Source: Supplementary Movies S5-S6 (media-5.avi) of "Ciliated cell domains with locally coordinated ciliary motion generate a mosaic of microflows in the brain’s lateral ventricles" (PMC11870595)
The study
The authors examine how multiciliated ependymal cells lining the lateral ventricles of the mouse brain are arranged, how their cilia move and how fluid flows over them, and test whether neuronal nitric oxide synthase (nNOS) plays a role, by comparing wild-type and nNOS-null (nNOS KO) mice.

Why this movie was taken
It is part of the live imaging of the knockout. Freshly dissected, flattened ventricle explants were stained with a far-red dye to show cilia (red), and fluorescent beads (green; 1 or 2 µm, the paper gives both) were added to the chamber to trace fluid movement. The file has eight panels (two rows of four), all labelled nNOS KO; how they divide between S5 and S6, and whether they are different fields or animals, is not stated. Recordings were made at 20x or 40x, 65-120 frames per second, for 3-4 s; the exact rate here is not given. No clock or scale bar is visible.

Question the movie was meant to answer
How do the cilia move, and how do beads travel over them, in ventricles lacking nNOS?

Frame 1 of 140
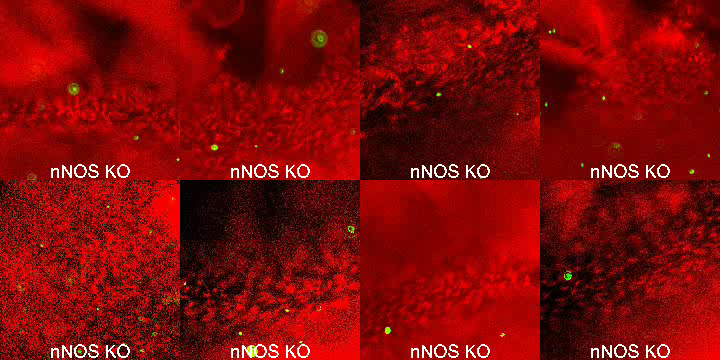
Ependymal cells wall the lateral ventricle with a one-cell-thick sheet, and each mature cell carries a tuft of motile cilia on its apical face. In healthy ventricles, axonemal dyneins slide the microtubule doublets to bend each cilium. Basal bodies aligned within and between cells point the strokes the same way, so many small tufts together push cerebrospinal fluid along the wall. Neuronal NOS makes nitric oxide when calcium-calmodulin activates it. In airway epithelium, nitric oxide can raise beat frequency through cGMP, so losing nNOS could plausibly alter ciliary beating, its coordination or the arrangement of the tufts; this movie probes the first two.

In these knockout explants, the cells have still built cilia: the far-red dye picks out many short, closely packed patches, probably individual tufts, in a band across most fields. The smoother areas beside the bands are probably out-of-focus tissue rather than bare epithelium, and one field is too noisy to resolve tufts. The tracer beads are sparse, some compact and others blurred into rings, so they float at different heights and will sample different layers of the flow. A single frame cannot show whether the cilia beat or the fluid moves; bead displacement must reveal that.

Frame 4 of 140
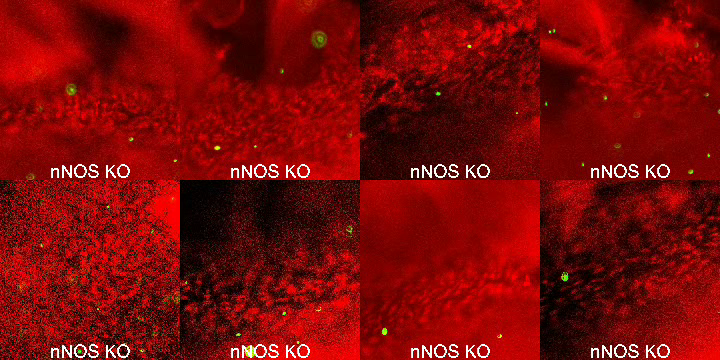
In several of these knockout explants, fluid is already moving over the ependyma, which suggests that at least some cilia still make a net propulsive stroke without nNOS. In the upper-left field, beads above and beside the ciliated band shift the same way together, as do both beads in the lower field third from the left, while the surrounding tissue stays in place. A shared direction argues for flow rather than Brownian jitter or stage drift. At this tiny scale viscosity dominates, so a bead moves almost only while the fluid around it moves.

Transport is uneven. In the second upper field one compact bead over the tufts shifts by nearly half its width, while a large, blurred bead well outside the ciliated zone hardly moves; most beads in the noisy field also stay almost still. Still beads may be stuck or in slower layers, so they need not mean idle cilia.

The tufts change shape between frames, as beating would produce, but four frames cannot give a beat frequency or show coordination between cells, and without wild-type fields the speed cannot be judged.

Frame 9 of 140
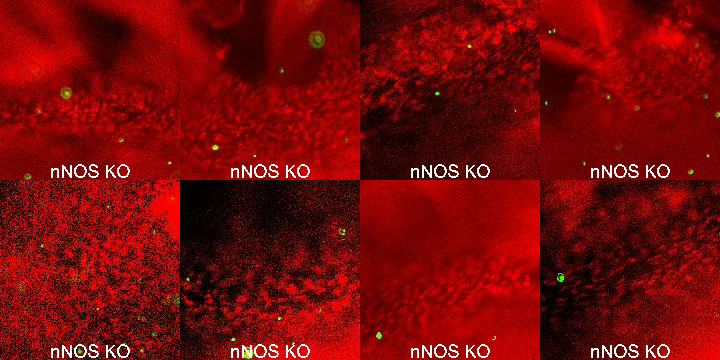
The ciliary carpet goes on driving fluid without nNOS, and several explants now show sustained, directed transport. In the upper-left field every bead outside the tufts keeps the same heading, but the bead below the band covers roughly twice the distance of the blurred one just above it. Such a difference fits a flow that varies with height above the wall and with local drive. In three of the lower fields (second to fourth), free beads also share a heading; even a large bright bead at the edge of the second creeps along with them. In the second upper field a faint bead streams across the tufts about as fast as beads in those lower fields.

Flow is not orderly everywhere. In the upper-right field, beads drift in different directions and one moves into the ciliated zone, perhaps following a local eddy. The compact bead in the second upper field swings by most of its own width and turns back with no net progress.

Tuft outlines keep reshaping between frames, consistent with beating. Without wild-type fields, neither the directed nor the irregular flow can be attributed to nNOS loss.

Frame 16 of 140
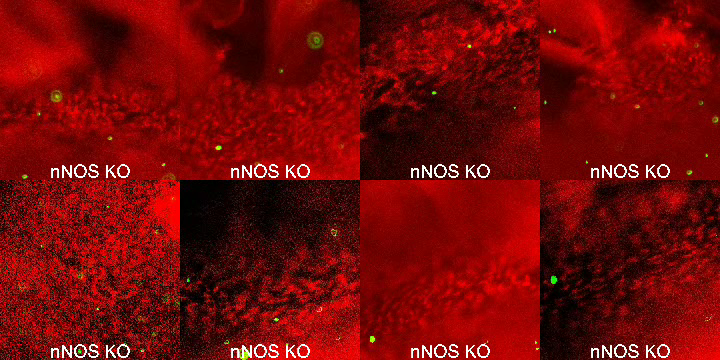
The knockout ependyma is still pumping fluid in a steady direction, as it would if effective strokes keep a common bias and many small pushes add up. In the upper-left field, the blurred bead over the band and the compact one below it now travel nearly the same distance, so the earlier twofold difference was not a stable layering of flow by height. Beads near the lower corners lag. In the second to fourth lower fields, free beads keep their shared heading at unequal speeds; one in the fourth also sharpens, which may mean it is changing height. In the second upper field the faint bead keeps streaming across the tufts.

Elsewhere, motion looks more local. The compact bead in that same field backs up slightly, swings forward again by almost its own width and starts back, as if tethered to cilia that reverse their stroke. In the third, one bead pauses, then shifts in a short step. In the upper-right field, central and right-hand beads move toward each other, supporting a local eddy or converging streams. In the noisy field the sharp beads stay fixed, but two blurred ones drift, so fluid is moving there too.

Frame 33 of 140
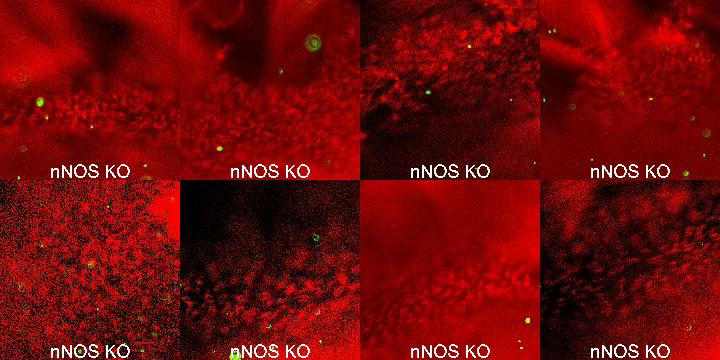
The knockout ependyma keeps carrying fluid steadily across several explants. In the third and fourth lower fields, the leading beads cross out of view while others follow, and a new bright bead enters the third on nearly the same heading, as sustained pumping would produce. Streaming also continues in the second upper field.

The upper-left field is no longer so simple. The blurred bead over the band sharpens into a compact spot, then nearly stops, so it has probably sunk toward the cilia, where flow is slow or back-and-forth. A small, sharp bead among the tufts beside it edges the opposite way to the main stream, which suggests a local countercurrent close to the cilia. The bead below the band keeps moving with the stream but angles toward the band and slows.

In the noisy field, one blurred bead drifts steadily while sharper ones stay fixed, so the still beads are probably attached to tissue. The large bright bead in the second lower field keeps creeping along with the flow. Opposing bead paths persist in the upper-right field, supporting a local eddy or converging streams.

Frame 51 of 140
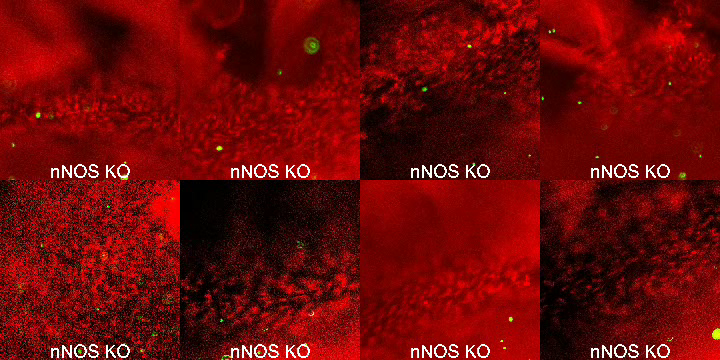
The knockout ependyma sustains bulk transport, while motion close to the cilia is more local. In the third lower field, a bright bead and the smaller pair below it travel almost equal distances, as a shared stream would carry them. In the fourth, a large bright bead or bead cluster enters behind the departing one on a similar heading.

In the upper-left field, the large bead slips into the band, stays in focus there and turns back, joining the small bead that was already edging along the tufts against the main stream. Two beads on the same reversed course favour a local countercurrent near the cilia over one bead's chance wobble. Beads below the band keep drifting steadily the other way.

The compact bead in the second upper field swings out and back about twice, roughly once every nine frames. The tufts around it brighten and fade at almost the same rate, so the bead is probably tethered to cilia and follows their strokes. The beat can therefore be counted per frame, but not in cycles per second without the exact frame rate. In the upper-right field, beads beside the ciliated zone and farther out still move oppositely, favouring recirculation.

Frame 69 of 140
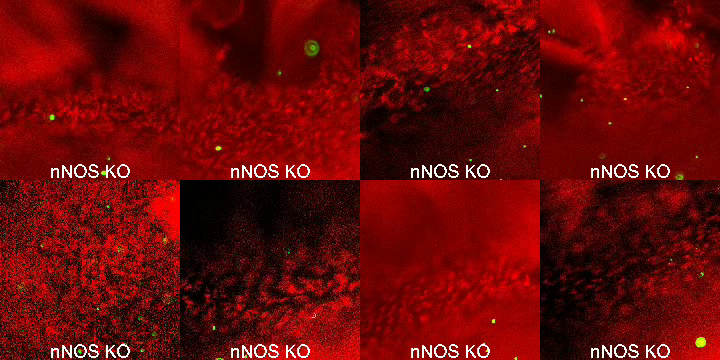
The knockout ependyma still shows two opposed streams within one field. In the upper-left explant, the large bead in the ciliated band, still in sharp focus, travels steadily along it while beads below the band drift the opposite way. This sustained course fits an organised countercurrent. The cilia could drive fluid one way along the band, with return flow balancing it in the closed chamber, or neighbouring tufts could pump in opposing directions; without bead heights I cannot separate these.

In the second to fourth lower fields, free beads keep their shared heading, and new ones enter the third and fourth, so pumping continues. In the upper-right field, two beads sharpen as they approach the ciliated zone, suggesting that recirculation also moves fluid vertically, unless focus shifted.

The compact bead in the second upper field still swings without progress at the same rhythm, supporting tethering. In the noisy field, one blurred bead drifts past fixed, sharp beads.

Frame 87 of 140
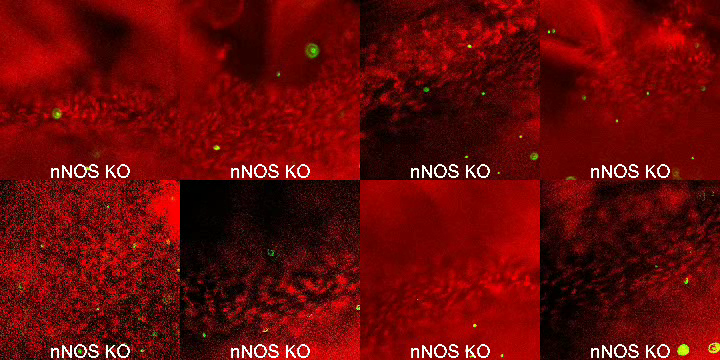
The knockout ependyma keeps fluid moving, but the pattern differs between explants. In the upper-left field, the bead in the band still goes against those below it, but it slows almost to a stop and begins to blur, so it may be leaving the layer that carried it. A similar split is clearer in the upper-right field: beads beside the ciliated zone all advance one way while those farther out edge slowly back, as cilia-driven flow with a slower return would produce.

The fourth lower field shows no such reversal. A bead over the tufts and beads well outside them travel nearly equal distances along one heading, so a single broad stream spans both regions. More beads enter there, some of them blurred and ring-like.

In the third upper field, free beads stream past while two beads over the tufts hardly leave their places, probably held by tissue or cilia. The compact bead in the second upper field makes about two more return swings, which further supports tethering. In the noisy field, the drifting bead sharpens as it moves, so its height has probably changed.

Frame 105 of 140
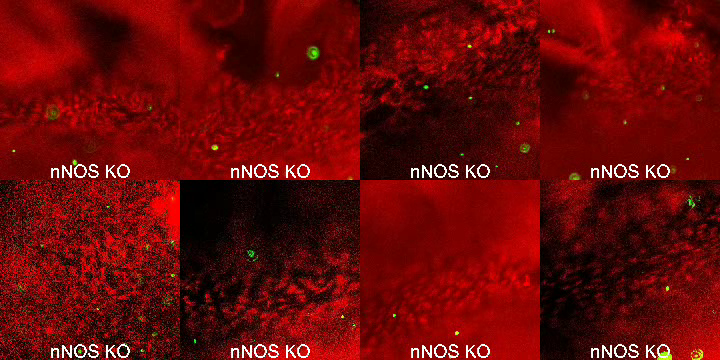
The knockout ependyma still pumps steadily, and one explant now links faster flow to the cilia. In the third lower field, a bead over the tufts covers about half as much distance again as one farther out, as expected if the cilia are the source of thrust, though differing bead heights could contribute. In the fourth, a compact bead and the two large bright ones move nearly equally, supporting one broad stream, but a blurred, ring-like bead at the far side of the band covers only about half as much.

In the upper-left field, the opposed streams are no longer evident: the bead in the band, a newcomer beside the same tufts and the beads below all drift the same way. The band bead turned back as it blurred into a ring, having gone against the stream only while in sharp focus. It has probably moved away from the level of the cilia into the main stream, so the countercurrent may still lie close to them.

In the upper-right field, a bead that had run along the ciliated zone has turned away and heads back outward, which shows recirculation directly. In the noisy field, two blurred beads drift together while a third below them moves oppositely, suggesting local recirculation there too. The compact bead in the second upper field still swings in place.

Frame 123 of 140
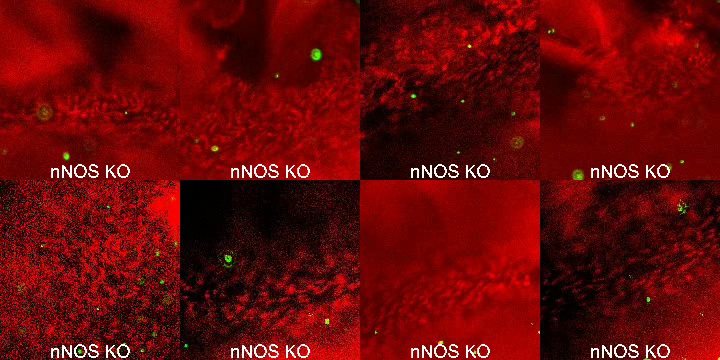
The knockout ependyma keeps pumping, and neighbouring layers of fluid move at clearly unequal speeds. In the upper-left field all free beads still head the same way, but a compact bead over the tufts covers about three times the distance of a blurred one over the same band. It advances in uneven steps, with one brief backward move, as expected close to beating cilia, whereas the blurred bead probably rides at a different height. In the fourth lower field, a compact bead again outpaces the large ring-like bead on the far side of the band, by well over half, so the broad stream there is not uniform across the field.

In the third upper field, outer beads move toward the band while the one at its edge runs fastest along it. This fits cilia drawing fluid in and sending it along the wall.

Opposed paths persist in the upper-right field. In the noisy field two compact beads approach each other past fixed ones, again suggesting local recirculation. The compact bead in the second upper field swings out and returns, still apparently tethered.

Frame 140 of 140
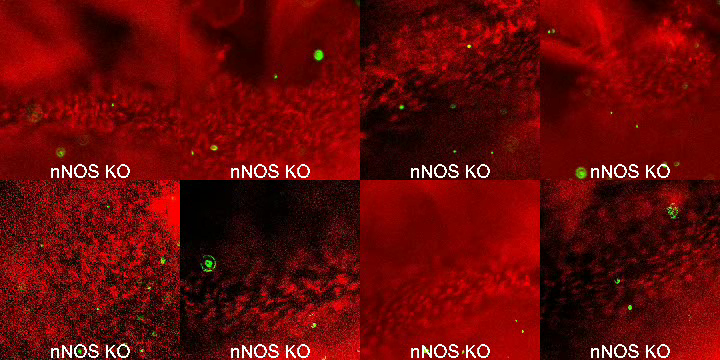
To the end of the recording the knockout ependyma keeps pumping, and speed again varies with position over the cilia. In the third upper field, the bead at the band's edge moves farthest, in uneven steps, while the outermost beads cover roughly a quarter to half that distance, as expected if thrust comes from the tufts. Upper-left beads over the band likewise outrun those below. The fourth lower field breaks this pattern: a bead over the tufts lags one beside them, so bead height probably matters too.

In the second lower field, a large ring-like bead beyond the band completes a nearly steady crossing of the field and outpaces its compact companion. In the second upper field, a small bead drifts steadily past the swinging one, so the fluid around it flows and tethering remains the best explanation. Opposed streams persist in the upper-right and noisy fields.

Ependyma without nNOS can therefore beat and propel fluid. Whether it does so more slowly or less coherently than normal requires wild-type recordings.

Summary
Ependymal cells carry tufts of motile cilia whose dynein-driven strokes drag fluid along the ventricle wall. When strokes share a bias, the small pushes add up to a stream. Knockout cells still built dense tufts, and these beat rhythmically throughout: most brighten and fade about once every 10-18 frames, depending on the field. Times are frame numbers, since the movie has no clock.

Beads already drifted together by frames 4-9, and transport continued to frame 140. It was most orderly in the second to fourth lower fields, where one large bead crossed most of the second at nearly constant speed, and in the second upper field, where faint beads streamed along one heading around a compact bead that swung in place.

Flow was less uniform elsewhere. In the upper-left field, two beads among the tufts went against the main stream between frames 16 and 87. The upper-right field recirculated: one bead ran along the ciliated zone until about frame 87, then turned back outward. The noisy field showed drifting beads among fixed ones.

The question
The movie answers the transport half well. Without nNOS fluid still moves, often steadily along one heading, but speeds differ among beads and some paths oppose each other (upper-left, frames 16-87; upper-right, to frame 140). Some beads stay fixed or swing, so not every bead reports free flow.

Ciliary motion is answered in part. Strokes are resolved as a rhythm of the tufts. If the file keeps every frame of a 65-120 per second recording, the fastest fields beat at roughly 7-13 Hz, near the 11.4 Hz baseline reported for wild-type mouse lateral ventricle [PMC2791093]; the exact rate is needed to be sure. Tufts within a field have broadly similar periods, but their signals do not rise and fall together beyond about one tuft.

This movie has no wild-type fields. In the paper's wild-type recordings (S4), beat periods per frame and bead speeds overlap those here, and some paths also oppose each other. About half of these knockout fields lie at or below the slowest wild-type field, but eight fields each, with unstated frame rates and magnifications, cannot settle whether nNOS loss slows flow, as it does in mouse trachea [PMC8008965].

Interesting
First, the large upper-left bead went against the stream only while in sharp focus, and turned back with it as it blurred (frames 85-105). Flow may reverse with height, with a countercurrent close to the tufts. I am sure of the opposed paths, but less so of the cause; a compact bead at the other end of the band later went with the stream. Fast three-dimensional bead tracking, with imaging of basal body orientation, would separate height from local tuft direction.

Second, the compact bead in the second upper field swings by nearly its own width about every 8.5 frames, some 16 times in the movie, and the surrounding tufts cycle every 9 frames or so. It is probably tethered to cilia and reports their strokes. Undersampling is unlikely if all frames were kept, since the true rate would then be above 55 Hz. Recording it at a known, higher frame rate would test this.

Third, a bead at the ciliated edge of the third upper field advances to frame 51, has barely shifted by frame 105, then moves on by frame 140; it can be followed throughout. Cilia may catch and release particles. Tracking non-stick-coated beads would test adhesion against local stagnant flow.

